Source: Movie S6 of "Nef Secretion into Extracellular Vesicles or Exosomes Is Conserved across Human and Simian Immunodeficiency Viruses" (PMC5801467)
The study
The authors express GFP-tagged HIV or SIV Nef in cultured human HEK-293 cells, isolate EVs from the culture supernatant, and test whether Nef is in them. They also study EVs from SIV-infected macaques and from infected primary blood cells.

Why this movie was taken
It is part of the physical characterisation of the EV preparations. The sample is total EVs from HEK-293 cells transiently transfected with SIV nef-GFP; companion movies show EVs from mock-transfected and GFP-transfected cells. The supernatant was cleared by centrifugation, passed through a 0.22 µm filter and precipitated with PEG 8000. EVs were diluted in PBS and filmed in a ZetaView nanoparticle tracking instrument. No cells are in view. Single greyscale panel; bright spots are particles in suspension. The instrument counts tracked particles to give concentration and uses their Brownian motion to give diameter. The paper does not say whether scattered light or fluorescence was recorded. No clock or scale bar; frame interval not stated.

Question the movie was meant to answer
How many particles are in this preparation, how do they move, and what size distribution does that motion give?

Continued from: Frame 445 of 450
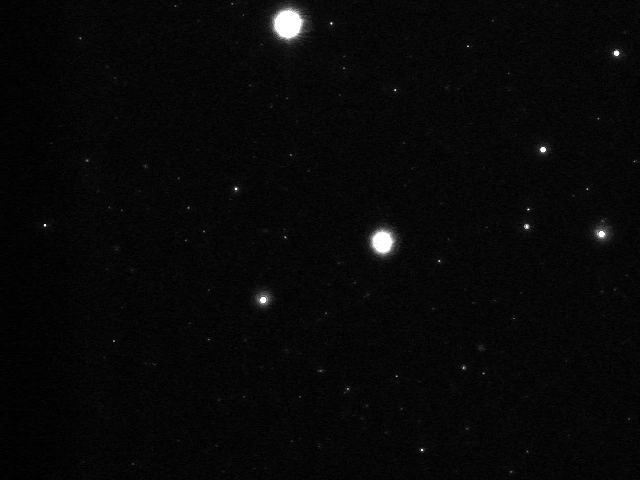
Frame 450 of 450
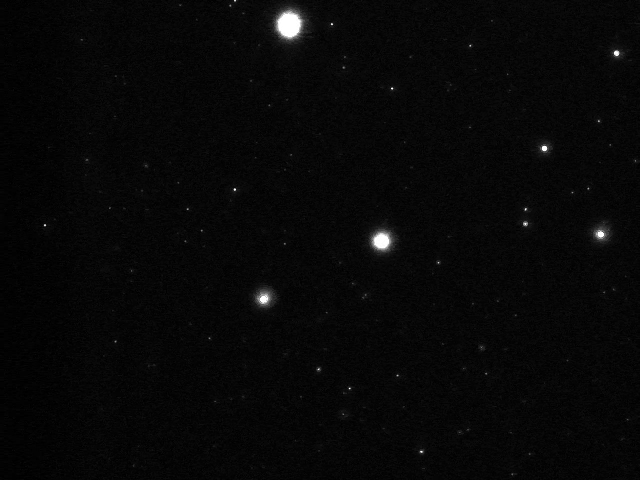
Over these last few frames the particles take short Brownian steps in mixed directions, mostly 0.1% to 0.6% of the field's width. So brief a sample cannot show a drift as weak as the one seen over longer intervals.

The main event is the partial return of the ringed particle. It had almost disappeared, but it brightens again over three frames in the same place, showing its core and a compact ring, then dims. It had therefore not left the observed layer; turning explains the flash, and its overall faintness still suggests weaker illumination or a change in depth.

The central aggregate contracts to a small elongated spot within one frame, recovers, lengthens and rounds up again, almost in place. Tumbling of a joined, irregular body still fits.

Smaller particles also flicker. One at lower right dims, brightens and dims again, while below centre a faint, elongated one becomes a compact bright point. Some apparent arrivals and losses are therefore the same particle crossing the detection threshold, which could break tracks.

The right-hand pair closes to about 2.2% of the field's width but stays distinct. The preparation ends as a dilute mixture of mainly faint vesicles and a few probable aggregates; its diameter distribution requires calibrated tracking.

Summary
HEK-293 cells expressing SIV Nef-GFP released these particles before filming; no release is visible here. Water collisions drive their Brownian motion, and fainter bodies generally diffuse faster. From frame 1 to 450, about a hundred detectable particles, mostly faint and probably small EVs, exchanged through the observed layer at roughly similar density, alongside a few much brighter bodies. The brightest flickered almost completely from one frame to the next, independently of one another, as expected if irregular bodies rotate. The central particle repeatedly changed outline, appearing two-lobed before 184, near 250–268, near 410 and again before 445. The ringed particle flickered in place, became dim and more compact after about 398, and partly returned at 447–449. The right-hand pair approached to about 0.75% of the field's width between 304 and 309 without fusing.

A weak, steady drift, smaller than single Brownian steps, ran in the same direction throughout and carried faint and bright particles alike. The upper, central, lower-left, ringed and far-right particles all ended about 3–7% of the field's width away sideways, and somewhat lower.

The frame interval is unknown, so times are frame numbers. All the particles jumped at 91, 181, 271 and 361, and the mock and GFP companion movies jump at the same frames. The movie is therefore probably five 90-frame recordings joined together, with pauses each worth roughly thirty frames of diffusion.

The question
The movie answers this partly. Each frame shows about a hundred detectable particles, but concentration needs the observed volume and dilution. The same detection finds roughly half as many in the mock and GFP companions; dilution is unknown, so this is not evidence of a Nef effect. Motion is Brownian plus weak drift. The size distribution looks broad: the few largest bodies diffuse roughly three to ten times more slowly than typical faint particles, implying diameters larger by about that factor. Brightness predicts diffusion only loosely. I cannot give diameters without frame interval, pixel scale, temperature and viscosity, and the four jumps must be excluded. Nothing here shows which particles carry Nef.

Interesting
1. The central body is probably two joined EVs or protein clumps (184, 250–268, 410, 445). It looks too bright for a typical small EV that passed a 0.22 µm filter, so PEG may have joined them afterwards. With plasma, PEG precipitates carried much more protein than size-exclusion fractions and showed dense aggregates by cryo-electron microscopy (PMC5027519). Confidence in a joined, irregular body is moderate to high; in its origin, low. Electron microscopy and PEG-free purification by size exclusion would test this.

2. Small vesicles may resist sticking once suspended: the right-hand pair nearly met and parted (299–330). Surface charge or attached molecules could repel them, or they may simply have passed at different depths. Confidence is low from one pair. Repeated sizing over hours at different salt concentrations, with zeta potential, would test it.

3. Brightness and mobility agree only loosely, so particles of similar size could differ in cargo density or composition: some may be vesicles, others protein clumps. Rotation, focus and position in the beam also change brightness, so confidence is low. In microglia expressing Nef-GFP, about half of the EVs carried Nef (PMC12809690), so a mixture is plausible here. Drift-corrected long tracks combined with calibrated scatter and GFP fluorescence, with detergent controls, could separate vesicles from protein clumps and identify Nef carriers.

